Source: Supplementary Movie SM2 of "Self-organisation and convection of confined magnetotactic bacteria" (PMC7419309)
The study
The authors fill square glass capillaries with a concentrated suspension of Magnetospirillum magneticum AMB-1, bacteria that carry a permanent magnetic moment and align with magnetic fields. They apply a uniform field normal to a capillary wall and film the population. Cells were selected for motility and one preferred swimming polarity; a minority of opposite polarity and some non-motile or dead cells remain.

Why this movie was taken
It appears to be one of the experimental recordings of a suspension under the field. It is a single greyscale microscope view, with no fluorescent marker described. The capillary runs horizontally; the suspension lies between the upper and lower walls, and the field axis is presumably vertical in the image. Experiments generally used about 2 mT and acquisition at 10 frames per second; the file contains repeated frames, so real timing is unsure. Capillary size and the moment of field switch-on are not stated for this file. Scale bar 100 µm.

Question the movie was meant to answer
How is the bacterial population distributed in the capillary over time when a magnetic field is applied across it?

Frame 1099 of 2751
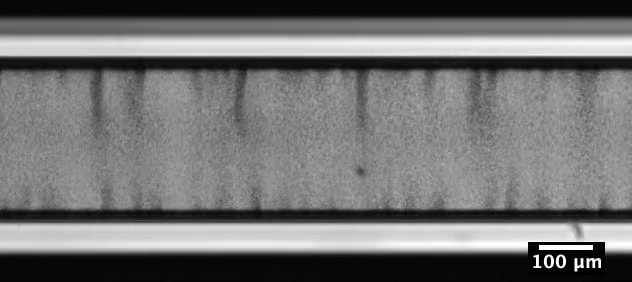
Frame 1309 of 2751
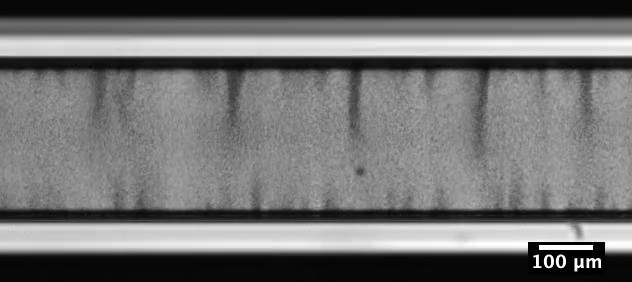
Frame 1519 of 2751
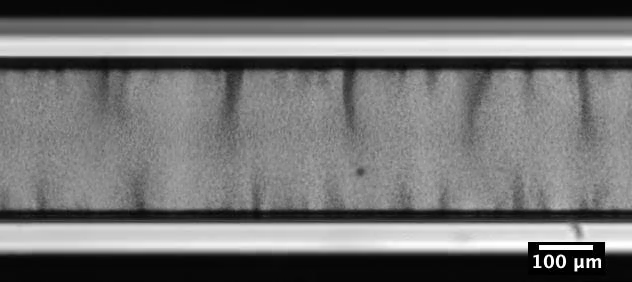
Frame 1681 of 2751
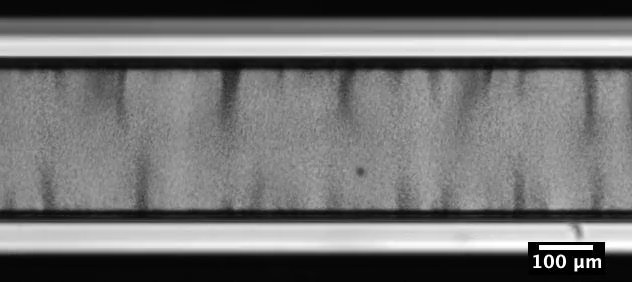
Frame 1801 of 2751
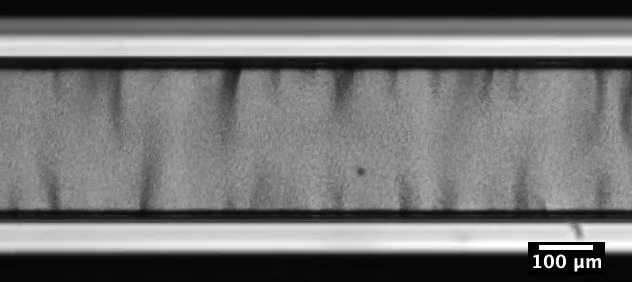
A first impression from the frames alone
Lower fingers go from nearly facing the upper plumes to standing in the gaps between them. Seen: at about frame 1099 the largest lower fingers stand almost opposite upper plumes, offset about 20-30 µm to the right. By frame 2749 the lower fingers mostly stand near the middle of the gaps between upper roots, offset roughly 65-100 µm, about half the upper spacing. Fingers that reach mid-gap seem to stop: the tall left finger hardly moves after about frame 2269 and the leftmost one hardly moves after about 2515. The finger under the speck is still off-centre and keeps moving right, while the one to its right appears to step slightly left, so both move toward the middle of their gap. The notes read this movement as drift from field tilt or capillary flow. Inference: two opposing arrays of jets, each made by cells of one polarity, may repel when face to face and fit together when staggered, so that down-jets and up-jets alternate as counter-rotating rolls. That would be slow self-organisation across the lumen between the two polarity groups. Positions were estimated by eye on small frames, and the two converging fingers could simply attract each other.

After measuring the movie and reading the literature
Opposing bacterial plumes partly interlock across the channel
In one film of magnetic bacteria swimming to opposite walls of a thin tube, the small plumes on one wall started out facing the large plumes on the other and slid mostly into the gaps between them, so that upward and downward streams came to alternate, though some did not settle mid-gap.

The experiments that would decide the cause (a repeat, a reversed or tilted field, a changed polarity ratio, tracer beads) are not among the films, so what follows describes one recording with seven main lower fingers.

In a magnetic field most cells swim to the upper wall and gather into plumes. Smaller fingers grow on the lower wall, presumably the reverse-polarity minority that the authors mention and neglect. The first reader proposed that these begin nearly facing the upper plumes and end in the gaps.

The pattern as a whole does this. Wall-to-wall correlation of darkness falls from +0.37 at 40 s, through zero, to -0.53 at 270 s. Finger by finger it is less tidy: four of seven end near mid-gap, two share a wide gap either side of its centre, and one at the frame edge stays face to face. Of six tracked, four came closer to mid-gap, one did not, and one moved away. Because both arrays are nearly periodic, the final antiphase alone could be chance at roughly one in ten.

I mapped motion from the speckle; the method recovers an injected shift. Down-streams lie beneath upper roots in 34 of 35 root-windows, wall motion spreads away from them in 34 of 35, and late up-streams fill the gaps. After frame 1900, how fast a finger moves relative to the others follows flow on its flanks (r = 0.78, p = 0.007; about 0.04 after correction for six tests). Sweeping by opposing jets predicts this.

Much of the reader's account fails. Fingers form in phase, and one crossed an upper root, so they do not simply repel. Two of six nearly stopped, but two passed mid-gap without halting, and gap phase explains under 2% of velocity. Before frame 1900 flank flow predicts nothing.

A shared rightward drift remains a serious rival. Early mean motion is opposite at the two walls, as a slightly tilted field would give for opposite polarities. That stream fades just as fingers speed up, so drift alone fits the late stage poorly.

The paper analyses one wall and one polarity; Fig. 1d shows the minority plumes without comment. Roll flow around plumes is known. What appears unreported is how the two arrays move relative to each other. SM2 is only suggestive, the simulations cannot test it, depth is projected, and PIV mixes swimming with flow.

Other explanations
1. Shared drift from field tilt or shear, with staggering a passing phase (about 0.3). For: fingers mostly move right, L4 through the facing position, and L5 and L6 past mid-gap; early mean motion is opposite at the two walls (-0.3 to -0.5 µm/s top, +0.4 bottom, frames 901-1300), as tilt would give for opposite polarities. Against: fingers speed up from 0.05-0.28 to about 0.5 µm/s while the mean lower stream falls from 0.4 to about 0.05; late velocities differ between fingers with local flow.
2. Merging among lower fingers, known from the paper (about 0.1 as main cause). For: L1, L3 and L5 absorb neighbours. Against: does not predict the relation to upper roots or the flank-flow match.
3. Optical artefact or stage drift (under 0.03). Against: fixed speck; wall patterns differ and decorrelate by mid-depth.
4. Repulsion when face to face, the reader's wording: not supported; early fingers stand in phase (+0.37) and L4 crossed a root. Plumes at different depths cannot be excluded.

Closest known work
PMC7419309 (source; opened) is nearest: same plumes, roll flow and merging; it treats one polarity and one wall. What is left as new: the relative position of the two plume arrays and its change with time, in one recording. PMC12806025 (opened at keyword passages): B. subtilis bioconvection plumes form a hexagonal lattice with toroidal flow, by migration and merging; a single array driven by gravity and oxygen. PMC10300678 and PMC3378596 (search summaries only): wall-mediated swimmer clustering, and polar order of phototactic swimmers. Six searches found no report of opposing arrays staggering; literature outside PubMed Central was not searched.

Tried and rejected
Velocity-versus-phase law: R2 0.016, and fastest just after mid-gap, so the reader's slowing at mid-gap is not general. Flow on the finger itself: weak and may include the finger's own texture. Early flank test: null. SM2 upper wall: too faint, with fixed dark bands. First tracker failed on merging plumes; upper roots re-tracked by guided centroid.

